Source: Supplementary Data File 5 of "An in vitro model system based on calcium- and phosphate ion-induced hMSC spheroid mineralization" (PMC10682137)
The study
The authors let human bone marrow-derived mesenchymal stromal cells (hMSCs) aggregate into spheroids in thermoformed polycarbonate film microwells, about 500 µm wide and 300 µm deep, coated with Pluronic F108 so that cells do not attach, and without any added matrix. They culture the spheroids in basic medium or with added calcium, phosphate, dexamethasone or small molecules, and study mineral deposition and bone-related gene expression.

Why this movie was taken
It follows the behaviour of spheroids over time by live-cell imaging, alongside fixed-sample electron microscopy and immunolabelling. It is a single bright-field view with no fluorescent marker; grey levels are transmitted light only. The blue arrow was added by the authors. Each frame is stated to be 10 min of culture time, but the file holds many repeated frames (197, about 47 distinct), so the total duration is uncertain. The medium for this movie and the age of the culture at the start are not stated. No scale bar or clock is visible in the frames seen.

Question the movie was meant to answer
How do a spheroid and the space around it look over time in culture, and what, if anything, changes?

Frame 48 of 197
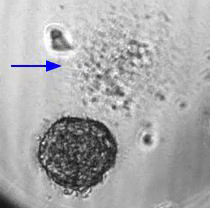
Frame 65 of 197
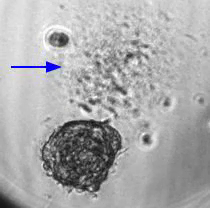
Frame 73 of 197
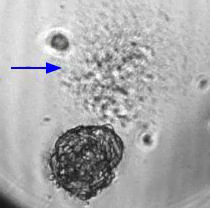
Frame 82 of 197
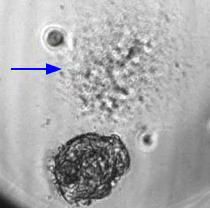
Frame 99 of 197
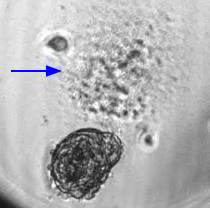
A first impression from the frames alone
The spheroid loses about half its outline without becoming clearly more opaque, which favours loss of cell volume or material over pure compaction. Seen: the silhouette falls by about 53% from frame 30 to 197 (earlier measurement), yet by eye the interior texture and darkness at frame 197 resemble those at frames 34-48. Reasoning: if the ball shrank equally in all directions, an area ratio of 0.47 means a volume ratio near 0.32. If all material stayed inside, material per unit projected area would roughly double. The same doubling holds if a flat mass simply rounded up, so conserved mass predicts a visibly darker spheroid either way. Inference: cells may be losing water, digesting themselves, dying or being shed. Caution: bright-field darkness comes largely from scattering and may saturate, and the exposure is uncalibrated.

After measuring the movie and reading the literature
Stem-cell ball shrinks without getting darker
One ball of human bone-marrow stromal cells loses about half its outline during a movie while becoming slightly lighter, whereas newly formed balls in a sister movie darken as they tighten, which suggests, without proving it, that this ball is losing material and not only packing tighter.

What cannot be tested comes first: this is one spheroid, of unknown medium and age, with no measure of dry mass, cell number, death or depth. The cause of its shrinkage is inferred.

Spheroids of primary stromal cells first tighten as cells pull together. Later they may shrink because cells die or digest themselves. Tightening concentrates material and should darken the ball; loss need not.

The observation holds. From frame 30 area falls to 0.49-0.55, optical density to about 0.86-0.88 and integrated optical density to about 0.48. The measurement used for the sister movie, in 6 of 6 settings, gives area 0.47-0.51, density 0.87-0.91 and integrated density 0.41-0.45. Background and a fixed out-of-focus spot stay steady. The last image alone regains its starting core density.

The reasoning needed a control, because bright-field darkness is mostly scattering and hardly varies with depth inside one image. The sister movie of spheroid formation gives two answers. Against the reading: while loose cells aggregate, integrated density falls to 0.65-0.73 in 4 of 4 wells though most cells are kept by eye. For it: once compact, 4 of 4 wells darken as they tighten and integrated density stays at 0.92-1.03. Only two wells, B and D, shrink enough to be a firm test, by at most 21%. D, with density near the main spheroid's, darkens too, although its integrated density drifts down by 7-8%. The detector had room: an overlapping clump raises local density to 0.65.

Net loss of material is the best reading (about 0.6). Hidden compaction remains (about 0.25). Water loss alone, which the first reader listed, predicts darkening and fits poorly. Where the material goes is open: the particle cloud stops spreading by about frame 43, before 72% of the area loss, but may still thicken.

Timing is inferred. The sister movie has the same repeat pattern, and its spheroids form by about image 14, matching the paper's 'approximately 2 h' at 10 min per distinct image. By that scale this movie covers under 8 h; if each file frame is 10 min, about 33 h.

The paper uses the movie only for particle accumulation, and no figure opened plots this shrinkage. Shrinkage with loss of viable cells is known in hMSC spheroids over days (PMC7266346). What is left as new is a modest optical argument in one object. Quantitative phase imaging with nuclear counts would decide it.

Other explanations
1. Pure compaction, hidden by a weak bright-field signal and fewer cell-medium interfaces. FOR: flat radial profile; mmc2 formation phase, 4 of 4 wells. AGAINST: compact wells B and D darken, D at similar OD; detector headroom. About 0.25.
2. Water loss with dry mass kept. FOR: lower hydration is inferred for endometrial MSCs in spheroids (PMC9953635); a review reports 75% smaller cell volume than in 2D (PMC4663368). AGAINST: dry mass per area and refractive contrast would rise, so it predicts darkening. The first reader listed it as a reading of unchanged darkness, but that does not follow. As main cause, about 0.08.
3. A flat body rounding up or turning. FOR: eccentricity varies 0.15-0.66 and depth is unseen. AGAINST: both axes fall, 80 to 56 and 84 to 60 px, and it also predicts darkening. About 0.05.
4. Imaging artefact. AGAINST: steady background and fixed spot. About 0.02.
Sub-question, is the lost material in the particle cloud? Textured cloud area grows 10073 to 15254 px by frame 43, then is flat (15416 at 197), while 72% of the area loss comes after frame 43. Against a clean separation, cloud contrast still rises from 22.4 to 24.5, so thickening of the cloud is possible.

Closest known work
PMC7266346 (opened), the nearest: primary hMSC spheroids fall to half their perimeter over 14 days, viable cells per spheroid drop within 7 days, autophagosomes appear from day 1, and earlier reports of shrinkage are cited. Same: shrinking hMSC spheroids. Differs: days, about 300 µm spheroids, no opacity measure; the authors also say size is not strictly explained by cell loss. Left as new: only an optical argument, in 1 spheroid and over a shorter time, that loss exceeds compaction.
PMC4663368 (opened): review; smaller cells, actomyosin compaction, apoptotic signalling; no opacity test in the passages read.
PMC9953635 (opened): lower hydration inferred from potassium; no spheroid shrinkage or opacity in the passages read.
PMC7308716 (opened): stress in spheroid eMSCs; no size series in the passages read.
PMC6189739 (abstract only): HUVEC/MSC spheroids shrink, possibly by contractility.
PMC4426301 (Tsai 2015, not available).

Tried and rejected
First segmentation cut translucent lobes in late frames. A second leaked into the cloud and debris; its late values were discarded. First mmc2 run returned nothing and was redone. mmc2 well C was dropped because a dark background patch joined the mask. Saturation was tested with the overlapping clump and rejected. Noise from repeats is uninformative, as repeats are identical. Absolute scale from the well wall was abandoned. The worry that the contrast came from different segmentation or sharpness was tested by running the mmc2 measurement on the main movie, with and without blur, and rejected. Searches on optical density, caspase-dependent compaction and scaffold-free spheroids found no bright-field mass-loss test.

